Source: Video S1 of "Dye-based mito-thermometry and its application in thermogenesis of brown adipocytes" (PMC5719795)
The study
The authors develop a way to follow mitochondrial temperature in living cells with two dyes that accumulate in mitochondria. Rhodamine B methyl ester (RhB-ME) gets dimmer as it warms; Rhodamine 800 (Rh800) is insensitive to temperature and serves as the reference. They apply it to primary cultured brown adipocytes, a heat-producing fat cell (species not stated in the text available).

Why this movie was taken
It applies the method to brown adipocytes given 0.1 µmol/L norepinephrine (NE). It is a single panel of ratiometric confocal images of a field of many cells on a black background. Pseudocolour shows the Rh800/RhB-ME intensity ratio, from blue (low) to red and white (high); a higher ratio is read as warmer mitochondria. The colour bar has no degree values. The printed clock runs from -5.0 to 45.0 min over 50 frames, about 1 min apart; the label "NE" marks treatment, presumably added at 0 min. Scale bar 20 µm.

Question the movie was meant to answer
Does the mitochondrial thermal ratio of brown adipocytes change after NE, and how do individual cells compare?

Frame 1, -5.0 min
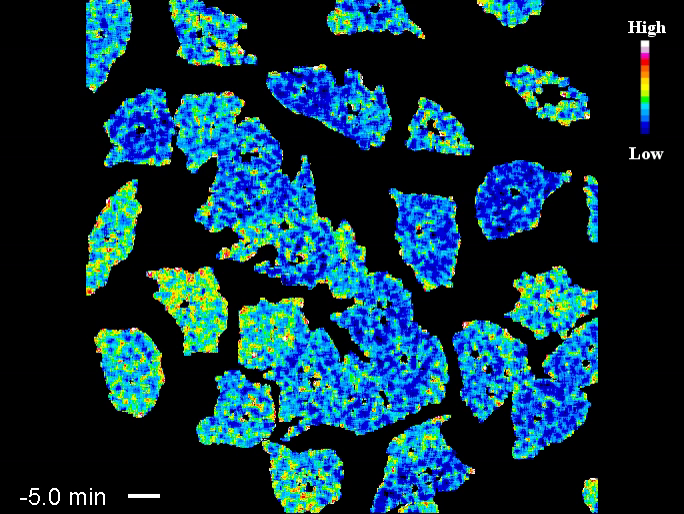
Brown adipocytes are built to turn fuel into heat: they pack lipid droplets among dense mitochondria whose inner membrane carries UCP1, a protein that can let protons back into the matrix without making ATP. From other work, norepinephrine acts on β-adrenergic receptors, chiefly β3 in rodents, raising cAMP and activating PKA. Lipolysis then frees fatty acids, which both feed respiration and open UCP1 against its block by purine nucleotides, so energy stored in the proton gradient is released as heat. The experiment asks whether that heat registers in the mitochondria themselves, and whether all cells respond alike.

Five minutes before norepinephrine, the cells are at rest, and most hold a low Rh800/RhB-ME ratio, as expected if UCP1 is largely inhibited. They already differ, though: several cells, including some at the left, sit at intermediate ratios while neighbours stay near the bottom of the scale. That could reflect differences in basal respiration or UCP1 content, but also unequal dye uptake, since both dyes probably accumulate according to membrane potential. Each cell is therefore best judged against its own baseline. The larger gap near the middle of some cells, such as the round cell at the right, is probably the nucleus, which holds no mitochondria; smaller round gaps are probably lipid droplets. The scattered high spots, especially along thin margins, may be ratio noise rather than hot mitochondria.

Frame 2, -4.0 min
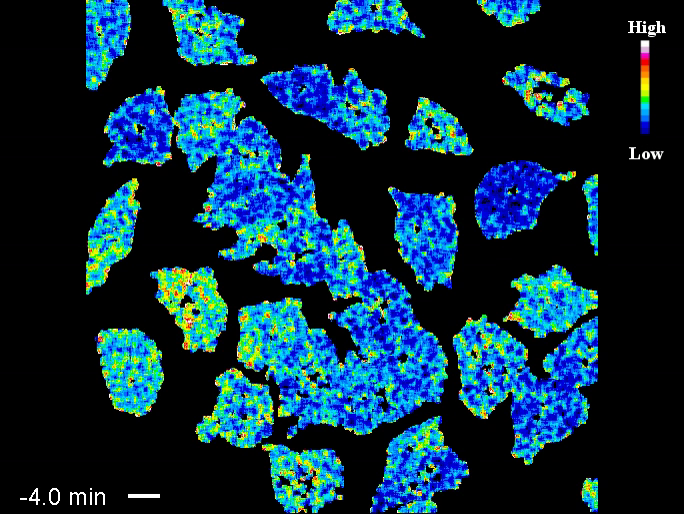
The resting adipocytes hold their thermal state: a minute on, with no norepinephrine yet, no cell has clearly left its baseline. Cells with intermediate ratios remain above their low-ratio neighbours, so the differences between cells last longer than one frame and are not just momentary noise. The frames cannot say whether they come from basal respiration, UCP1 content or dye loading.

Within each cell, by contrast, the fine mottling has largely rearranged. Small high spots vanish in one place and appear in another, including in the relatively high-ratio cell left of the central cluster. Heat diffuses across micrometres in far less than a second, so lasting hot patches inside a cell would be hard to sustain. The reshuffling is more likely pixel noise, with some mitochondrial movement or focus drift. A real response to norepinephrine should therefore appear as a sustained shift of a whole cell's ratio.

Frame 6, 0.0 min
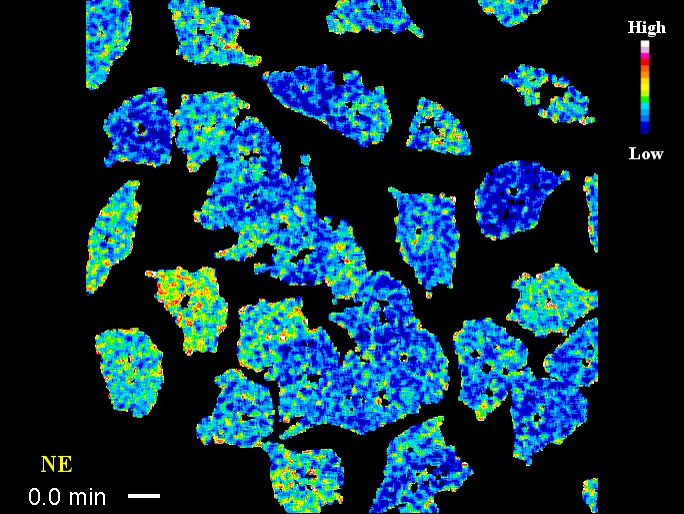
The brown adipocytes reach the moment of norepinephrine treatment still at their resting ratios. Over four minutes their ratios fluctuate without a sustained rise or fall. The cell left of the central cluster looks about a tenth higher at 0 min after holding level through the previous frames; a single raised frame is too brief to count as a response. No field-wide response is visible at 0 min, which is unsurprising: receptor binding, cAMP production, PKA activation and lipolysis must come first, and from other work heat output builds over minutes.

The differences between cells also persist where cells touch. In the lower central cluster, an intermediate-ratio cell keeps its contrast with the low-ratio cells pressed against it. Heat should pass quickly between touching cells, so a lasting step like this probably owes more to dye loading or membrane potential than to temperature. The companion raw-channel recording of the same cells supports that: this cell holds about 1.6 times the Rh800 of the low-ratio cell beside it, and no less RhB-ME, whereas a warmer cell should have dimmer RhB-ME. That strengthens the case for comparing each cell with its own baseline.

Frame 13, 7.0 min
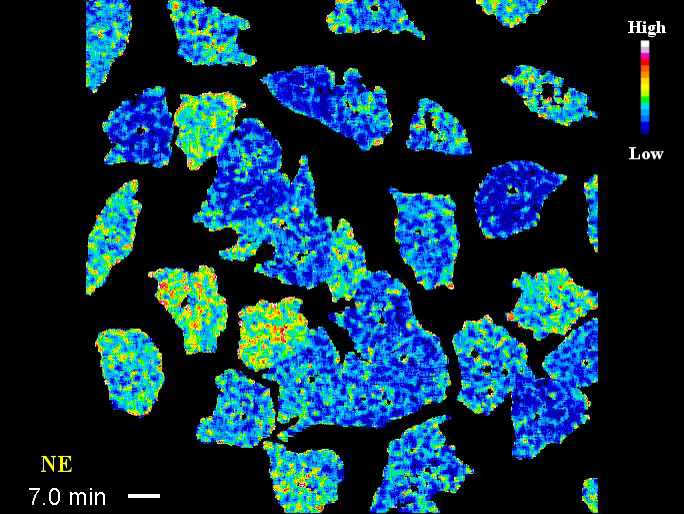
Norepinephrine's first visible effect is a small dip, not a rise: within 1–3 min almost every adipocyte slips below its resting ratio, on average by about a tenth. In the companion raw-channel recording RhB-ME brightens more than Rh800. Cooler added solution or a slight hyperpolarisation could do this; no vehicle control is available to tell.

Then two cells, both intermediate at rest, rise one after the other. The upper-left cell, between two low-ratio cells, is raised by 5 min and climbs further; the intermediate cell in the lower central cluster follows from about 6 min, its high values spreading across the cell body. Most others stay at their lowered ratios, and the cell left of the cluster has not risen.

The lag fits the cAMP–PKA–lipolysis route to UCP1 activation. In both risers the raw channels dim together, RhB-ME faster than Rh800. Falling Rh800 points to depolarisation, as expected when UCP1 leaks protons; in hepatocytes the uncoupler CCCP gives the same unequal loss (PMC6117307). Some of the rise may therefore be dye leaving rather than heat. The borders with unchanged neighbours stay sharp, although heat should cross them quickly. The rise must last to count as a sustained response.

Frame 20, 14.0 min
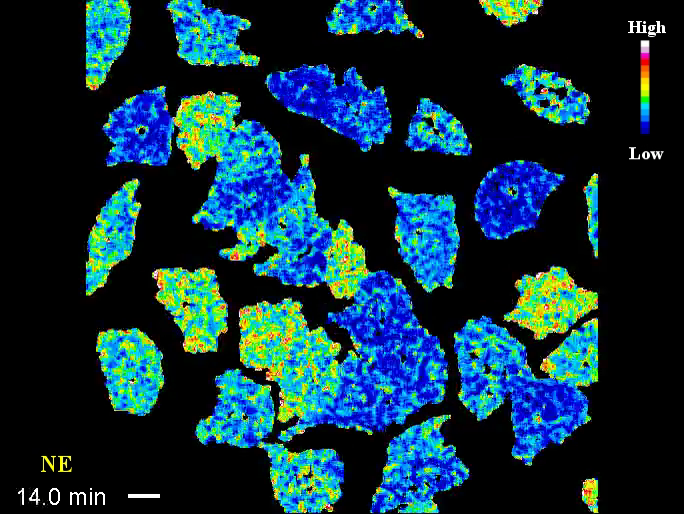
More adipocytes join the norepinephrine response, each on its own schedule, and the first two stay raised, so their shift now counts as sustained. A cell cut by the top edge rises from 8–9 min and becomes the strongest responder by 12 min. The small cell wedged between the upper and lower clusters climbs from about 8 to 12 min. At the right edge one cell rises from about 9 min, and the neighbour above it brightens mainly at 13–14 min. In the lower cluster, the low-ratio cell touching the early responder climbs from about 12 min and approaches it, so a low resting ratio does not rule out a response.

That cell lagged its neighbour by about six minutes, far too long for heat conduction. It probably reached its own threshold of signalling and fatty-acid supply late; a signal passed through gap junctions is possible but untested. As each cell rises, both dyes fall in the raw channels, so recruitment looks like depolarisation cell by cell.

The adjoining cell at the cluster's base instead sits below its resting ratio and holds about 1.4 times its resting amount of both dyes, suggesting more polarised mitochondria. The round cell stays low too. Differences in receptors or lipase may not explain this: in mouse brown adipocytes lipase phosphorylation did not predict which cells responded, and UCP1 level did only moderately (PMC5680398).

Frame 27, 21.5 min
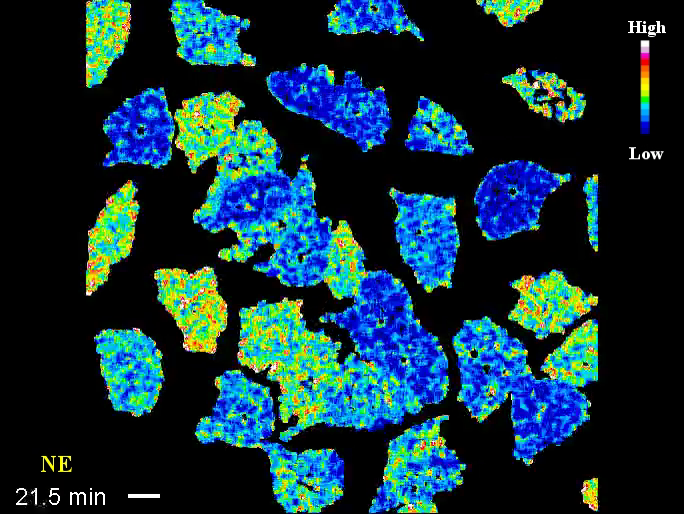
Norepinephrine keeps recruiting adipocytes, and in both clusters the newest responders lie beside earlier ones. The cell just below the upper-left early responder rises from about 15 min and is intermediate by 17–19 min. In the lower cluster, a third adjoining cell climbs from about 16 min, but from well below its resting ratio, and passes that level only at about 18–21 min; its neighbours rose at about 6 and 12 min. In the raw channels it first held about 1.5 times its resting dye, then lost a third of it in six minutes, so it seems to depolarise from an unusually polarised state.

That order hints at a relay, perhaps cAMP or Ca2+ crossing gap junctions, but chance differences in cell-intrinsic timing could produce it too. The large cell above the third responder stays low despite contact, and separate cells also rise, so contact is neither sufficient nor necessary.

The cell left of the cluster, slow until now, climbs clearly from about 20 min while both its dyes dim. The upper-left corner cell rises from about 14 min, the elongated left-edge cell at 20.5 min and one bottom cell from about 18 min, whereas the rounded cell at lower left stays below rest. The upper-right cell rises as its signal-free gaps widen and both its dyes fade; depolarisation would do that, but so would a shape or local focus change. The round cell remains unresponsive.

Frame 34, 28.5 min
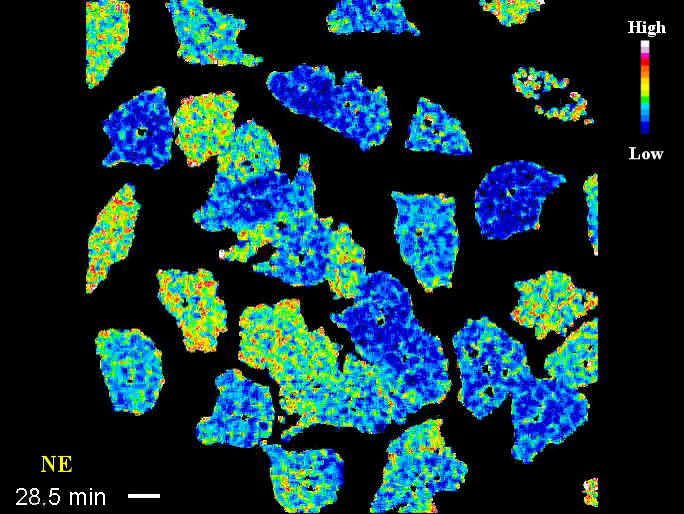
The norepinephrine response is moving from recruitment to maintenance, although the latest recruits are still building. Early responders, including the upper-left cell and the first lower-cluster cell, hold raised ratios with only minute-to-minute flicker. The elongated left-edge cell and the third lower-cluster cell keep climbing for most of this interval, and they and the cell left of the cluster go on losing both dyes in the raw channels. No low-ratio cell clearly joins them; small lifts in the low cell at lower right and part of the upper elongated pair are too slight to call.

In the early responders both dyes stay low and nearly level, so a depolarised state is being maintained, probably by PKA-driven lipolysis keeping UCP1 open. Since cells shed heat quickly, a plateau this long would require continuing heat production if the ratio reports temperature; a stable depolarisation with the dyes at a new balance would look the same.

The proposed relay has stalled: the large cell touching the third responder is still low some ten minutes after that neighbour began to rise, which favours cell-intrinsic differences. The round cell also stays low.

The upper-right cell loses more measurable signal, leaving separated islands. Its neighbours stay sharp, so a shift of the whole focal plane is unlikely; dye loss or a change in that cell's shape fits better. It is now so dim that its high ratio is weak evidence of thermogenesis.

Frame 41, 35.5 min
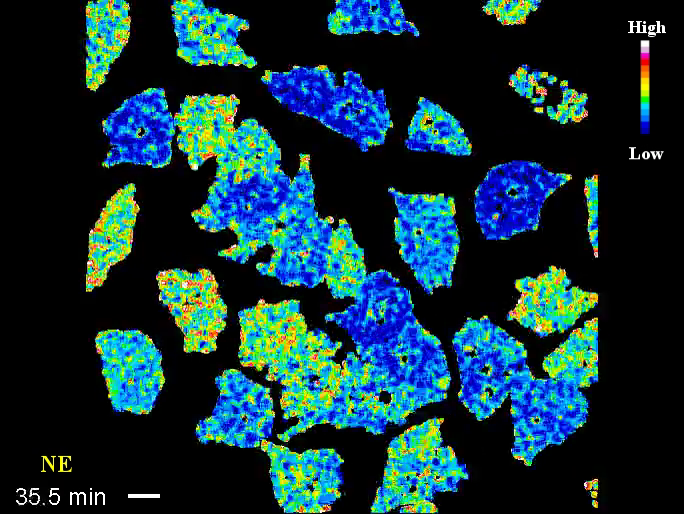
The norepinephrine response stays on its plateau: responders continue at raised ratios, non-responders stay low, and no cell makes the clear multi-minute climb seen earlier. The cell left of the lower cluster flickers around a steady raised level, and the small cell wedged between the clusters ends a little lower, within its own flicker. Nothing yet shows UCP1 activity being switched off by receptor desensitisation or cAMP breakdown.

The low cell at lower right sits slightly above its 28.5 min level from about 30 min onward, but it is probably not a late version of the same response: in the raw channels it still holds more of both dyes than at rest, whereas every clear responder has lost both. Its small lift comes from Rh800 staying high while RhB-ME slips, so it suggests a polarised cell with a shifting dye balance. The lift in the upper elongated pair has faded, so it was probably fluctuation.

The round cell remains low after more than half an hour, making simple delay less likely. It has gained some of both dyes, which suggests polarised mitochondria. In mouse brown adipocytes, a hyperpolarised group after norepinephrine still contained UCP1, and the authors attributed it to complex V running backwards and pumping protons out (PMC5680398); whether that happens here is not shown. The upper-right cell is most fragmented at about 32 min and then partly fills in, so its ratio still says little about heat.

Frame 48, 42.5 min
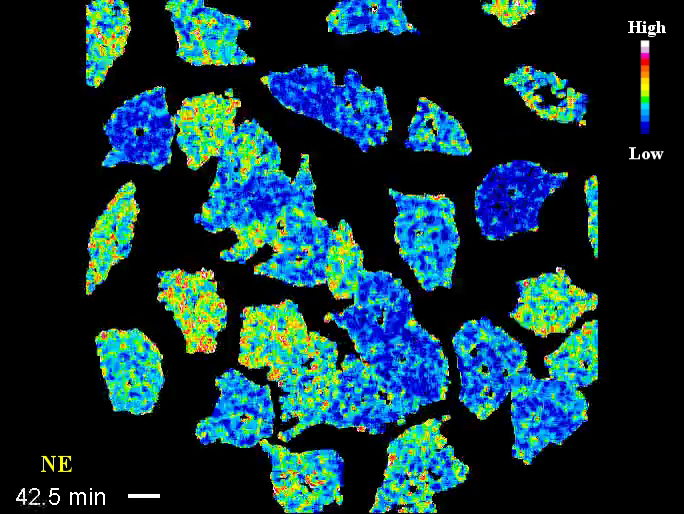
The norepinephrine plateau is starting to fray: some responders hold while others ease back. In the lower cluster, the third responder falls toward its low neighbours from about 36.5 min and stays down, blurring the step between it and the large unresponsive cell. The adipocyte just below the upper-left early responder also slips, less steadily. Strong responders fade too: the elongated left-edge cell gives back about half its rise, and the upper right-edge cell eases. The upper-left cell, the first lower-cluster responder and the cell left of it stay raised.

The raw channels suggest why the third responder faded: both dyes climb from about 0.8–0.9 of their resting level to slightly above it, as expected if its mitochondria repolarise. UCP1 probably closes there again, as phosphodiesterases lower cAMP or fatty-acid supply falls and purine nucleotides regain hold. In the left-edge and right-edge cells RhB-ME recovers a little while Rh800 stays low, so they remain depolarised; a slight cooling would look like this. Bleaching would not return dye, so it does not explain the fading.

The round cell remains low. The upper-right cell regains a nearly continuous signal by 42.5 min as both dyes return and its ratio falls back close to rest. Lasting damage is therefore unlikely; repolarisation, or a change of focus or shape in that cell, fits better.

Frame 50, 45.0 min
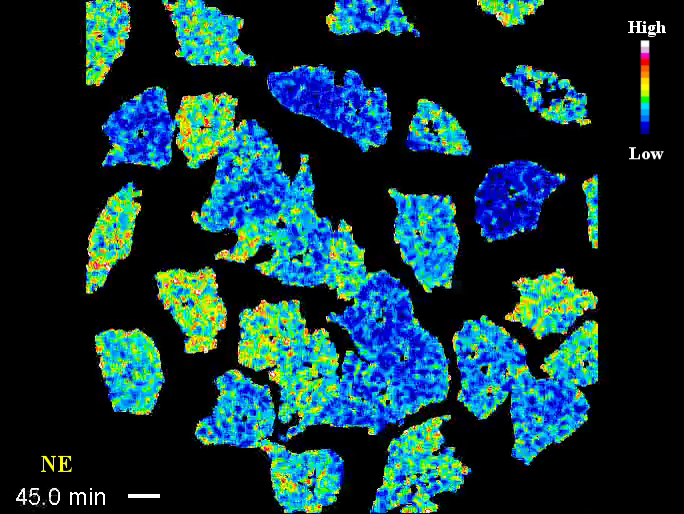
The norepinephrine response ends split between cells rather than switching off together. The upper-left early responder, the first two lower-cluster responders, the cell left of them, both left-edge responders, the right-edge cells and a bottom cell stay above their resting ratios. A few of them, including the first lower-cluster cell and the cell to its left, ease a little in the final frame, too briefly to call a decline. The third lower-cluster responder remains low, almost matching its large unresponsive neighbour and no higher than at rest, so its rise was transient. The cell below the upper-left responder falls again at 45 min, though its flicker makes its fading less certain.

Persistent responders probably keep cAMP–PKA signalling and fatty-acid supply high enough to hold UCP1 open, and the raw channels still show them depleted of both dyes, hence depolarised. The third cell holds a little more of both dyes than at rest, so it has repolarised. The round cell never responds and never loses dye. Rh800 thus gives a rough view of membrane potential, but without temperature calibration the movie still cannot separate heat from unequal dye loss.

The upper-right cell keeps its recovered, mostly continuous signal, its ratio is back at rest, and both dyes are near nine-tenths of their resting level, which argues against lasting damage.

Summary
Brown adipocytes make heat when norepinephrine raises cAMP and activates PKA; the freed fatty acids fuel respiration and open UCP1, which lets protons re-enter the matrix without making ATP (known from other work, not shown here). Here the cells rest at unequal but fairly stable Rh800/RhB-ME ratios from -5 to 0 min. Within 1–3 min of norepinephrine almost every cell dips by about a tenth. About 13 of some 30 cells then rise one by one: the upper-left cell by about 5 min, the first lower-cluster cell by about 6 min, a strongly responding top-edge cell from 8–9 min, and others up to about 21 min, including lower-cluster neighbours from about 12 and 16 min. In the companion raw-channel recording of the same cells, these responders lose both dyes, so their mitochondria have very probably depolarised, while non-responders gain both. Responders then plateau. From about 36.5 min some fade: the third lower-cluster cell regains dye and returns to its resting ratio, and the elongated left-edge cell gives back about half its rise. The upper-left cell, the first two lower-cluster responders, the cell left of them, the right-edge cells and a bottom cell remain raised at 45 min. The round cell never responds.

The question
Partly answered. The ratio does change after norepinephrine, but it rises in only some cells, with different delays, sizes and durations. Comparing 0.0 with 21.5 and 35.5 min shows the rises beside unresponsive neighbours; 45.0 min shows both persistent and transient responses. The cell left of the lower cluster starts high, so its rise is proportionally small, but it lasts from about 20 min to the end and comes with loss of about a third of both dyes. Low-ratio cells are not simply unreadable: in the paper's CCCP movie, with different cells, even the lowest-ratio areas climb within minutes. Without vehicle-treated cells, norepinephrine's causal role here rests on timing; a related study found that a β-blocker inhibits these responses (PMC5680398). Without calibration, and with both dyes leaving depolarised mitochondria unequally, a higher ratio cannot be equated with degrees, or firmly with heat.

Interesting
1. Non-responders drop below their resting ratio by 1–3 min, stay about 10–15% low for roughly half an hour and drift back near rest by 45 min, while gaining both dyes. Cooler added solution, dye loading and hyperpolarisation are all possible; complex V pumping protons outward has been proposed for such cells (PMC5680398). Test with vehicle controls and oligomycin.

2. Lower-cluster neighbours respond in sequence, from about 6, 12 and 16 min, then the spread stops. A gap-junction signal is possible, but I favour cell-intrinsic delays, with low-to-moderate confidence. Test with gap-junction blockers, a cAMP sensor, or stimulation of one cell.

3. Touching cells keep sharp ratio steps for many minutes, although heat should cross quickly. At rest the step in the lower cluster comes from extra Rh800, the temperature-insensitive dye, and after norepinephrine the ratio rises where Rh800 falls. I am confident that dye loading and depolarisation contribute. Test with a thermometer that does not depend on potential, calibrated warming and UCP1-deficient cells; UCP1 staining afterwards could show whether the round cell lacks it.

